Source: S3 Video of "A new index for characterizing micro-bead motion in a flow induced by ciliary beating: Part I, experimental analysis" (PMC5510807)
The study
The authors film human nasal epithelial cells, brushed from the inferior turbinate of patients with chronic airway infections (cystic fibrosis and primary ciliary dyskinesia ruled out), and track micro-beads near the cilia to relate ciliary beating to the fluid motion around it.

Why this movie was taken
It is one of three example micro-bead tracking movies, from patient 10. Single brightfield panel, ×40 objective, no stain or fluorescence. Living cell clusters sit in water-like survival medium without mucus, at 20–25 °C, with no drug treatment. The ciliated edge of a cluster is viewed side-on in the focal plane. The added polystyrene beads are 4.5 µm across and serve as flow markers. The methods give recording at 358 frames per second and 0.32 µm per original pixel (256 × 192); this file is 640 × 480 with 151 frames, so its scale, playback speed and real duration are uncertain. No clock or scale bar is visible.

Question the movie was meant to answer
How do the cilia along this edge beat, individually and relative to their neighbours, and how do nearby beads move?

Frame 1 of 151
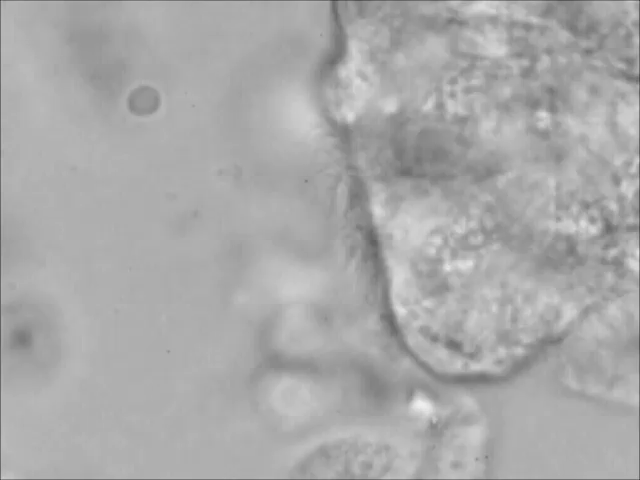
This is a cluster of human nasal epithelial cells whose ciliated apical surface faces the open medium. In airway epithelium generally, each multiciliated cell carries a couple of hundred motile cilia, in which axonemal dynein uses ATP to slide microtubule doublets past one another. That sliding becomes bending, with an extended power stroke and a recovery stroke swept closer to the surface, and the difference between them drives net flow. Neighbouring cilia can fall into step through the fluid, producing metachronal waves. Here there is no mucus to push, so the cilia work against a water-like fluid, and the beads will report how much of that work becomes transport.

The cilia form a fine, pale fringe along the cluster's side, about 5 µm deep if the sharp bead is taken as 4.5 µm. They appear below a smooth apical bulge, possibly a non-ciliated or damaged cell, and thin out toward the rounded tip, which looks bare. Some shafts resolve singly, mostly slanting away from the surface, but one frame cannot show their stroke phase or prove that they beat. The focused bead lies some 25–30 µm from the fringe, well beyond ciliary reach, so only the fluid could carry it. The granular cell bodies still have a continuous outline.

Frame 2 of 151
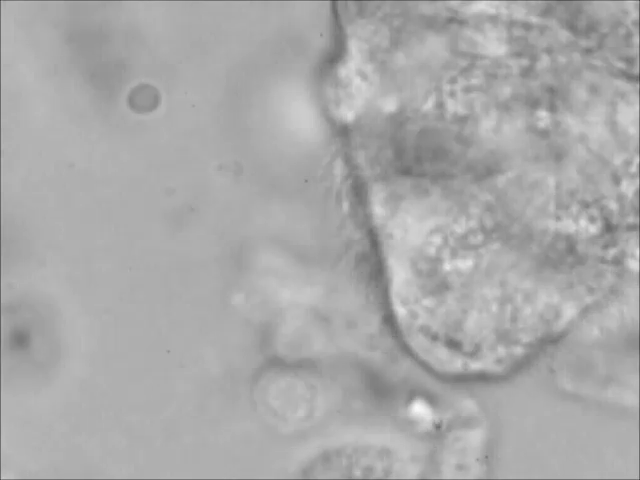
The cilia are beating: their shafts take up new positions while the cell border beneath them stays put, so this is active bending and not the cluster shifting. Below the bulge, pale shafts now stand out in different places, and farther toward the tip a few project obliquely outward where the fringe had looked more streaked along the surface. Neighbouring patches therefore probably sit at different phases of the stroke, but two frames cannot separate power from recovery or show a metachronal wave.

The fluid has moved too. The focused bead shifts about 0.4 µm roughly parallel to the ciliated edge, away from the bare tip, and small particles between bead and fringe move in a similar direction. Shared motion that far beyond ciliary reach fits ciliary flow better than independent Brownian jitter, although background drift or one phase of an oscillation remains possible. The loose rounded cells near the tip also change in appearance, perhaps through slight movement or refocusing.

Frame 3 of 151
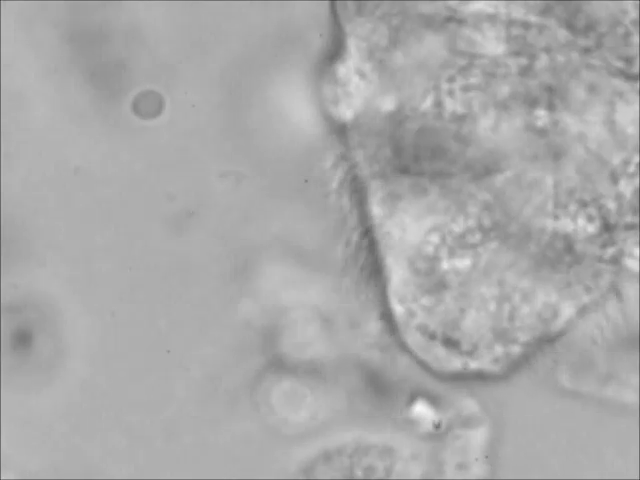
The ciliated cells are driving fluid that does not move steadily: the focused bead has reversed, travelling about 1 µm toward the bare tip and slightly toward the fringe after its smaller step the other way. Small particles between bead and fringe also shift mainly tipward, so the fluid is probably moving as a body. Brownian motion is an unlikely cause, because a 4.5 µm bead in water should diffuse only about 0.15 µm along any axis even in a tenth of a second. The reversal weakens steady drift in the earlier direction and favours a power–recovery oscillation, with net transport still undetermined.

The cluster is not a fixed wall: its granules and border have stepped roughly 0.3 µm outward and away from the tip, opposite to the fluid, which could be recoil from the stroke. The cilia have changed posture by more than this. Shafts farther toward the tip form a denser, darker brush, while the pale shafts below the bulge are less distinct. These patches could be at different stroke phases, though cilia leaving focus would look similar. Fine streaks on the far side of the tip may be another ciliated patch.

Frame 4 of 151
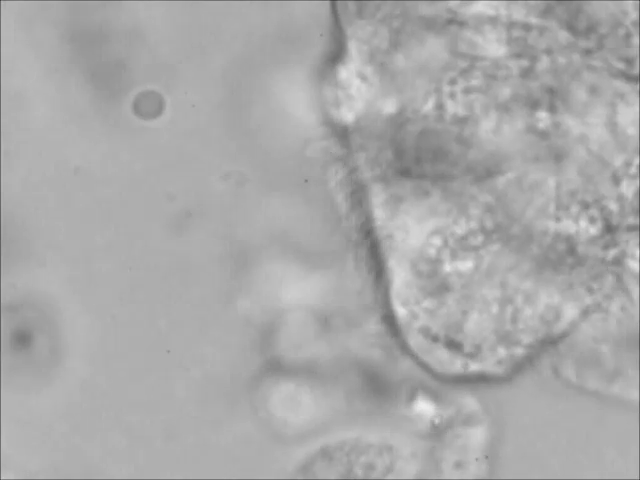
The cilia toward the tip have left the raised posture they held a frame ago: the brush of separate shafts has collapsed into a thinner, blurred band. Below the bulge, pale shafts are distinct again. This exchange between patches supports a phase difference along the edge, but not yet a travelling wave. The lowered patch could be in recovery, though the end of a power stroke or bending out of focus would look similar.

The whole cluster has swung back, its granules moving about 0.4 µm inward and tipward to almost where they began. It is therefore loosely held, and the forces at its cilia probably rock it.

The focused bead has almost stopped, moving roughly 0.1 µm, and the small particles nearer the fringe shift only slightly. Water-like fluid has almost no inertia at this scale, so the driving probably weakened, or forward and backward motion cancelled between frames. Healthy nasal cilia at room temperature average about 12 Hz soon after sampling (PMC8305583), so postures this different from frame to frame suggest that each beat is sampled only a few times.

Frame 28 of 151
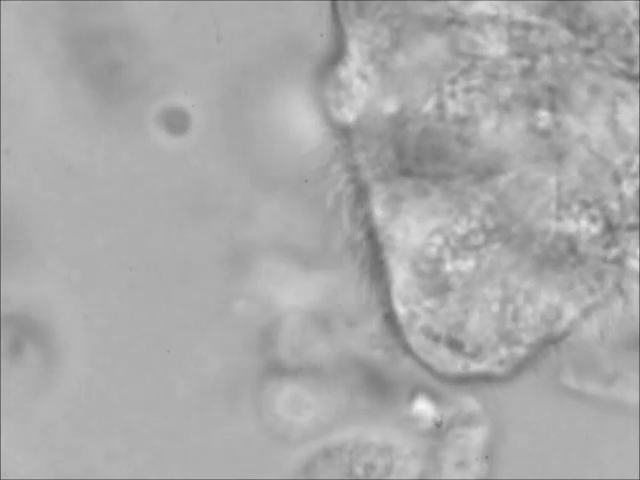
The cilia are producing net transport as well as rocking the fluid. The focused bead lies about 4 µm from its earlier position, having moved toward the fringe and toward the bare tip in nearly equal measure. That exceeds its back-and-forth excursions of roughly a micron or less, so each cycle fails to cancel completely, as expected when power and recovery strokes differ. The tipward component suggests a tipward power stroke. The inward component probably reflects fluid drawn in to replace what the cilia pump along the surface.

The small particles parted before they faded from view. One nearer the fringe, just past the bulge, travelled about 5 µm inward and tipward; another, farther out and farther along, moved about 2.5 µm tipward and away from the cilia. Uniform drift cannot do this, so the flow probably turns away from the edge partway along it. The focused bead's stronger halo hints at movement in depth too.

The cluster keeps rocking by about half a micron and returning, without drifting. Shafts now stand out both below the bulge and nearer the tip, so these patches do not simply alternate. Streaks persist on the cluster's far side, where a second ciliated patch seems increasingly likely.

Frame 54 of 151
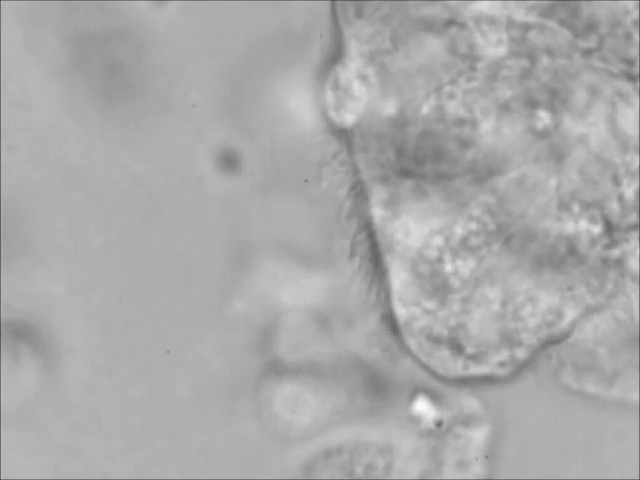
The ciliated edge is still pumping fluid tipward, and the flow is stronger closer to the cilia. Over a similar number of frames, the bead has covered roughly 9 µm, about twice its previous displacement, and now lies some 12 µm from the fringe. Its tipward travel slightly exceeds its approach. A small particle passing just off the bulge moved faster still, about 9 µm tipward and inward in 12 frames. This fits fluid drawn inward and then swept along a surface whose driving decays with distance, and it strengthens the case for a tipward power stroke. The bead has also blurred, so it has probably moved in depth, though a slight focus change soon after frame 28, seen in the cell granules, may contribute.

The patches keep different time. The tipward cilia repeat about every 2.9 frames, a rhythm the rocking cluster shares, while those below the bulge repeat more irregularly, about every 3.7. Aliasing may hide the true rates, but one shared frequency would give one apparent period, so these patches cannot hold a fixed phase. The fringe keeps its depth. Nearer the tip, shafts range from slanting tipward to separate curved tufts, but sampling is too coarse to time power and recovery.

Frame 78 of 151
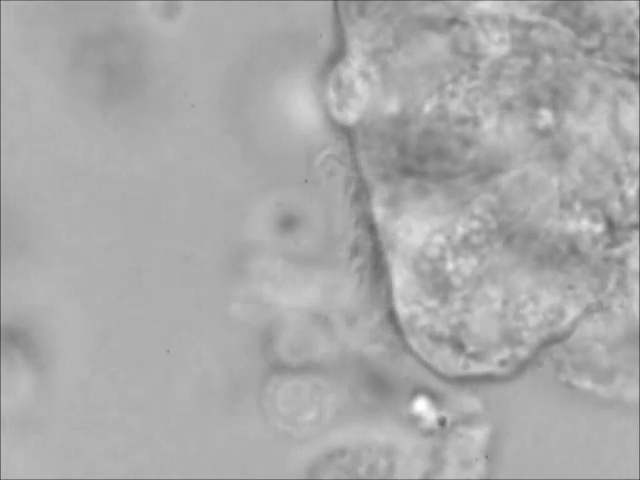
The ciliated cells pump fluid tipward along their edge while fluid now leaves them farther along. The tracked bead has gained about 11 µm in about as many frames as its previous 9 µm, and its centre lies some 7 µm from the fringe. Its tipward travel is more than half again its inward travel. It moved fastest just before frame 73; after that its approach stalled and only tipward motion continued.

From about frame 66 a small particle appears beyond the bead, level with the tipward cilia, and moves the other way, about 6–7 µm away from them in twelve frames. Inflow near the bulge therefore turns into outflow nearer the tip, a circulation that one uniform current cannot produce. A blurred body beyond the bulge moves about 2 µm inward and tipward. Of two distant blurred bodies, the one out from the tip shifts about 1 µm away from the cluster and the other stays put.

The flow is still pulsatile: the bead rocks by up to about a micron along the edge and just now makes almost no net gain. The cells beyond the tip also rock, in the cluster's rhythm but almost opposite in phase. The fringe keeps its depth. Below the bulge, some shafts curl into hooks, possibly recovery-stroke bends.

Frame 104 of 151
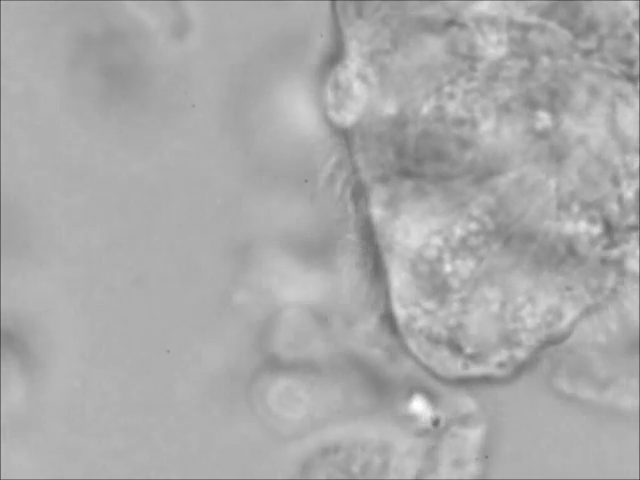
The cilia are still beating and pumping, and the tracked bead is being carried into the fringe while it leaves the focal plane. It first ran about 3 µm tipward with no further approach, until about frame 91. Its shadow then spread and dimmed as it turned inward, moving about 4 µm toward the cilia by now. The flow here is probably three-dimensional, and the slower in-plane motion may mean that some movement has gone into depth, not that the pump weakened.

The small outward-moving particle has gone on retreating from the tipward cilia, by about 7 µm if the faint speck seen now is the same one, so inflow and outflow continue side by side. The body beyond the bulge has advanced about 3 µm tipward and inward, more than before. The distant blurred body out from the tip creeps slightly farther from the cluster.

Within the latest frames, the patch below the bulge goes from lying close along the surface to a fan of raised shafts. The tipward patch meanwhile fades from a darker brush to a faint haze. Such combinations keep changing, as expected if the two patches run at different rates. The fringe depth shows no obvious decline.

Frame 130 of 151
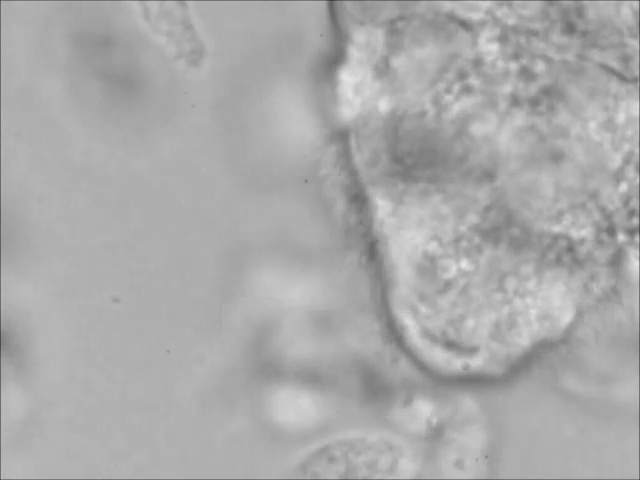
The cilia have probably drawn the tracked bead into their own layer. Its blurred shadow kept moving inward after frame 104, reached the fringe by about frame 112 and could no longer be told apart there by about frame 118. From then the focal plane cuts the cluster at a different depth: the bulge looks rough and not smooth, the tip cell shows a continuous dark arc, and other granules have sharpened, all within an outline that only rocks. A focus shift or slight tilt explains this better than cells remodelling, and it prevents any later view of the bead.

Within the latest frames, shafts below the bulge go from raised to lying almost along the surface, then to short, dark tufts. The small outward-moving particle, now about 30 µm from the fringe, rocks by up to a micron but has also retreated about 4 µm farther. Pulsation and outflow therefore both reach that far.

The particle beyond the bulge now resolves as an elongated granular body, perhaps a shed cell. Its leading end has advanced about 4 µm, mainly tipward, though refocusing may exaggerate this. The distant blurred body out from the tip has shifted 1–2 µm away from the cluster while the other stays put, consistent with continued recirculation.

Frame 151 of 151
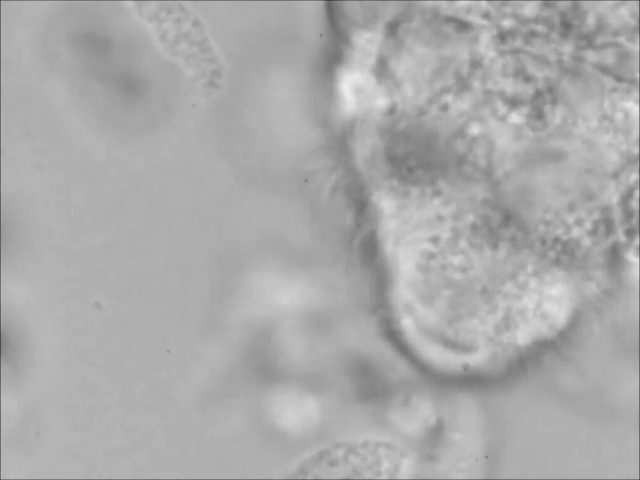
The cilia are still beating and moving fluid at the end of the movie. In the latest frames, the shafts below the bulge go from slanting tipward to a low haze along the surface, then rise into a pale fan; just tipward, one shaft or bundle arches in a hook. This could be recovery leading into a new power stroke, but the sampling is too coarse to confirm the order.

The granular body beyond the bulge has advanced about 4 µm, tipward and toward the cluster in similar measure. The small particle far from the fringe has continued outward by nearly 3 µm, still rocking, and the distant blurred body out from the tip has crept about 1 µm the same way. These opposing drifts cannot come from one uniform current. They support recirculation, with inflow near the bulge and outflow near the tip, though depth differences leave its full shape unknown.

The far-side streaks now resolve as short projecting shafts. They change posture from frame to frame, which makes a second, beating ciliated patch very likely. Focus has shifted again inside the cluster, but its outline holds.

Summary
Dynein-driven bending sweeps the cilia of these nasal cells through water-like medium, and inequality between power and recovery strokes turns rocking into transport. In frames 1–4 the focused bead reverses direction 25–30 µm from the fringe, so the pulsation reaches far beyond ciliary length. By frame 54 it has travelled about 14 µm, inward and tipward in nearly equal measure; by frame 78 its centre lies about 7 µm from the fringe. It then runs tipward, blurs, and turns inward from about frame 91. Its shadow reaches the fringe near frame 112 and is lost. Meanwhile a small particle moves away from the tipward cilia from about frame 66, roughly 20 µm by the end.

The cluster itself rocks by about 0.6 µm, and the cells beyond its tip rock almost opposite to it. The kymograph shows that rhythm, about 2.9 frames per cycle, from start to finish, so beating shows no obvious fatigue. Its fading contrast after about frame 115 goes with a focus shift, not a weakening pump. With no clock, I cannot give seconds or a beat frequency.

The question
The movie answers partly. Individual shafts lean, lie down, rise and hook (frames 1–4, 54, 78, 151), but three to four samples per apparent cycle cannot order power and recovery strokes, and aliasing is possible.

Neighbouring patches do not share one beat. Tipward cilia repeat about every 2.9 frames, those below the bulge less regularly about every 3.7, and a far-side patch about every 3.5. Their relative phase must therefore drift, which explains why they sometimes differ (frames 3–4, 104) and sometimes stand out together (frame 28). No travelling metachronal wave is demonstrated.

The bead oscillates by up to about a micron, mainly along the edge and at the tipward patch's rhythm. It also drifts inward and tipward, roughly twice as fast nearer the cilia (frames 1–73). This fits a tipward power stroke. Outflow nearer the tip shows that the flow turns, but few tracers and changing depth leave the field incomplete.

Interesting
1. The cluster, the cells beyond its tip and the bead all rock at the tipward patch's rhythm, while a distant blurred body stays still. This argues against whole-field vibration. That patch probably shakes its own loosely held cluster, and the cluster may help pulse the fluid. I am confident of the shared rhythm, not of its cause. Faster recording, a firmly held cluster, or local ciliary arrest would test it.

2. Patches on one cluster keep different apparent rates, including a far-side patch of moving shafts beyond an apparently bare tip. The true rates probably differ between cells or with local damage. I am confident that the tipward rate differs from the others, less so of the irregular one below the bulge. Full-rate recording would give true frequencies; ciliary and basal-body staining would map the gap and the axes.

3. Inflow near the bulge coexists with outflow near the tip (small particle, frames 66–151), suggesting recirculation. I am fairly confident of the opposing drifts, less of a closed loop, since the faint particle is followed across a dim interval around frames 92–104. Three-dimensional tracking of many small tracers, with and without a dynein inhibitor, would test it.

